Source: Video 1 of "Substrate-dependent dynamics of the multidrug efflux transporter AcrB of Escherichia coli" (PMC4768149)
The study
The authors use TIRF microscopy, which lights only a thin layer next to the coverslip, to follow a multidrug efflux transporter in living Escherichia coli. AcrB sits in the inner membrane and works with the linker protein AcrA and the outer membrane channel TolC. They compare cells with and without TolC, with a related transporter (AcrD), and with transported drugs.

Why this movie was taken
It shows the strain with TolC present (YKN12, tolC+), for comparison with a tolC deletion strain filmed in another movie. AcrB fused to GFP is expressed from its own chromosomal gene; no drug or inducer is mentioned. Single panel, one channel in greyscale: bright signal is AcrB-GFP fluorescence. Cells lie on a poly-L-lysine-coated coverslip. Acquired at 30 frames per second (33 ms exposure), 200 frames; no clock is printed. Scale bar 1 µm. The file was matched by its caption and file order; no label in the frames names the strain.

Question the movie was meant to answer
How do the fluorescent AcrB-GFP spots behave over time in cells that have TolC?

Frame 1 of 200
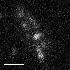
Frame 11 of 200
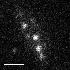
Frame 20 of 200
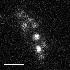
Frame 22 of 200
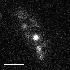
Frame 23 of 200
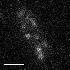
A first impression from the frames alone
AcrB-GFP sites keep fixed addresses for 6.6 s while their brightness fluctuates strongly. Seen: the inner and outer sites near the cell end occupy the same places in frames 1, 38, 122 and 200, within about 0.1 µm. The central site fades almost completely in frame 23 and returns in place by frame 28. Known: free diffusion at reported inner-membrane rates (0.01-0.1 µm²/s, cited in the notes) would carry a trimer 0.5-1.6 µm in this time. Inference: the pumps are anchored, plausibly through AcrA and TolC. Repeated capture at fixed docking sites would look similar, so fixed address and fixed molecule are not the same claim.

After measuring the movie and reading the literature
Drug pumps stay put while their light flickers
In the one TolC-carrying bacterium of this movie, three of four measured spots of the drug pump AcrB stay within tens of nanometres for 6.6 seconds while flickering, as the source paper already reports, and the fourth and brightest is probably two fixed spots about 0.12 micrometres apart that bleach one after the other.

AcrB is a drug pump in the inner membrane of E. coli. With AcrA and TolC it forms a duct to the outside. TolC runs through the cell wall, so a pump joined to it should not drift. The first reader saw spots keep their places for 6.6 s while flickering, and inferred anchoring.

What could not be tested comes first. Each condition here is one cell, no spot was deliberately bleached and watched for recovery, and AcrA was not removed. The movies therefore speak to TolC-dependent immobility, not to AcrA or to slow exchange.

Three of four measured sites do hold their place: 10-frame positions scatter by 8-17 nm and displacement barely grows over 100 frames. The spot map correlates at 0.83 with itself 3 s later; this is 0.81 when TolC is restored, but 0.07 in the cell without TolC, where spots visibly wander. My automatic tracker agrees in order but not cleanly: 18 of 22 tracks are stationary here, 13 of 26 with restored TolC, 3 of 21 without. Some common motion in the TolC-less cell is not excluded.

The flicker is real. The central "fade" lasts one frame (22: 248, 23: 29, 24: 126) and belongs to memoryless noise. Blinking GFPs are the likely cause, but a spot outside the cell flickers less, so this stays an inference. The paper's bleaching traces show similar scatter.

The central site is the exception. It steps down and is dark from frame 188, and its centre moves 70 nm near frame 107 while other sites move 12-21 nm. Two fixed emitters explain this best. Frames 1-85 alone, before the shift, already favour two in held-out data, and the spot is stretched along the expected axis and round afterwards. One emitter jittering between two places is less likely but possible. Thus a three-level trace from one spot need not be one trimer; this is one focus.

Fixed address against fixed molecule: the one address that could be tested stayed dark for 3.1 s, against fast refilling there. The end sites do not dim, so slow exchange there is open.

The main claim is in the source paper: it cites this movie, gives MSD and diffusion with and without TolC, shows stepwise bleaching and overlap with TolC, and names TolC in peptidoglycan as the anchor. Its supplement also shows a few mobile foci in controls. The nearest other paper opened reports the same for MmpL5. The finding is already explained; a small caution about counting remains.

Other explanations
1. Repeated capture at a fixed dock. For: gives fixed addresses; G and H do not dim (131->137, 98->112, first vs last 50 frames). Against: 1 of 1 testable dark address was not refilled (3.1 s). About 10% as the main cause; untested at G, H and B.
2. Cell or membrane stuck to poly-L-lysine. Against: S2 on the same coating is mobile. About 3%.
3. Movement in the TIRF field or focus causes the flicker. For: the outside spot flickers less, and a few site pairs correlate (F-I 0.45, A-E 0.37, F-C 0.35). Against: most pairs are below 0.3 and variance grows with mean, not mean squared. About 20%.
4. Lamp flicker or display rescaling. Against: in frame 23 F is 29 (mean of frames 21, 22, 24: 176) while E is 83 (mean 37) and G 100; background steady at 16.2±0.4. Under 3%.
5. For F's 70 nm shift: one complex hopping at frame 107. Against: frames 1-85 alone already need two positions (held-out residual 7,684 and 7,275 for two emitters; 9,662 and 11,577 for one of free width), the spot is stretched along the predicted axis (sigma 2.31±0.03 vs 1.93±0.03 px) and becomes round afterwards (1.68 vs 1.76); controls G and B are not stretched that way. A single emitter jittering between two positions and then settling is not excluded: per-frame scatter is 25 nm along the axis and 11 nm across. About 20% together.

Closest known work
PMC4768149 (source; opened, all text and the figures that show this experiment): same movie, same claim, plus deletion and complementation. Left as new: only the two-emitter reading of one focus and the full 6.6 s follow-up.
PMC7845600 (opened at matching passages): MmpL5-GFP, a related transporter in mycobacteria: foci fixed with MmpS5, mobile without, three-step bleaching. Same method; different protein, no TolC.
PMC5147803 (opened at one passage): TonB in E. coli is relatively immobile, perhaps confined by peptidoglycan; another protein, another cause.
PMC4276291 (abstract only): free diffusion of a model membrane protein and lipid in E. coli.
PMC10875188 (abstract only): fluorescent-protein bleaching steps are hard to count because intensities are noisy and variable; nearest to the caution about counting.

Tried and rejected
- Light regained at G and H as evidence of exchange: extra segments (G 31-35 and 131-151; H 145-148) are favoured only modestly by BIC. Not claimed.
- Three emitters in F: residual falls only from 56,164 to 48,679 and positions are uncertain. Not claimed.
- First unmixing of F with poorly placed positions showed a false rise of emitter 2 at frame 108; replaced by the global fit and the frames 1-85 test.
- Bright vs dim frames of F within 1-85 do not differ in centre beyond error: no support for two emitters from that test, though equal blinking of both would give the same.
- Outline centroid as a whole-cell drift measure: moved 15 px in S1 simply because F bleached; unusable.
- Automatic tracks have outliers in crowded cells, so map persistence carries more weight.
- Literature searches for live single-molecule AcrB or CusA assembly found nothing closer.

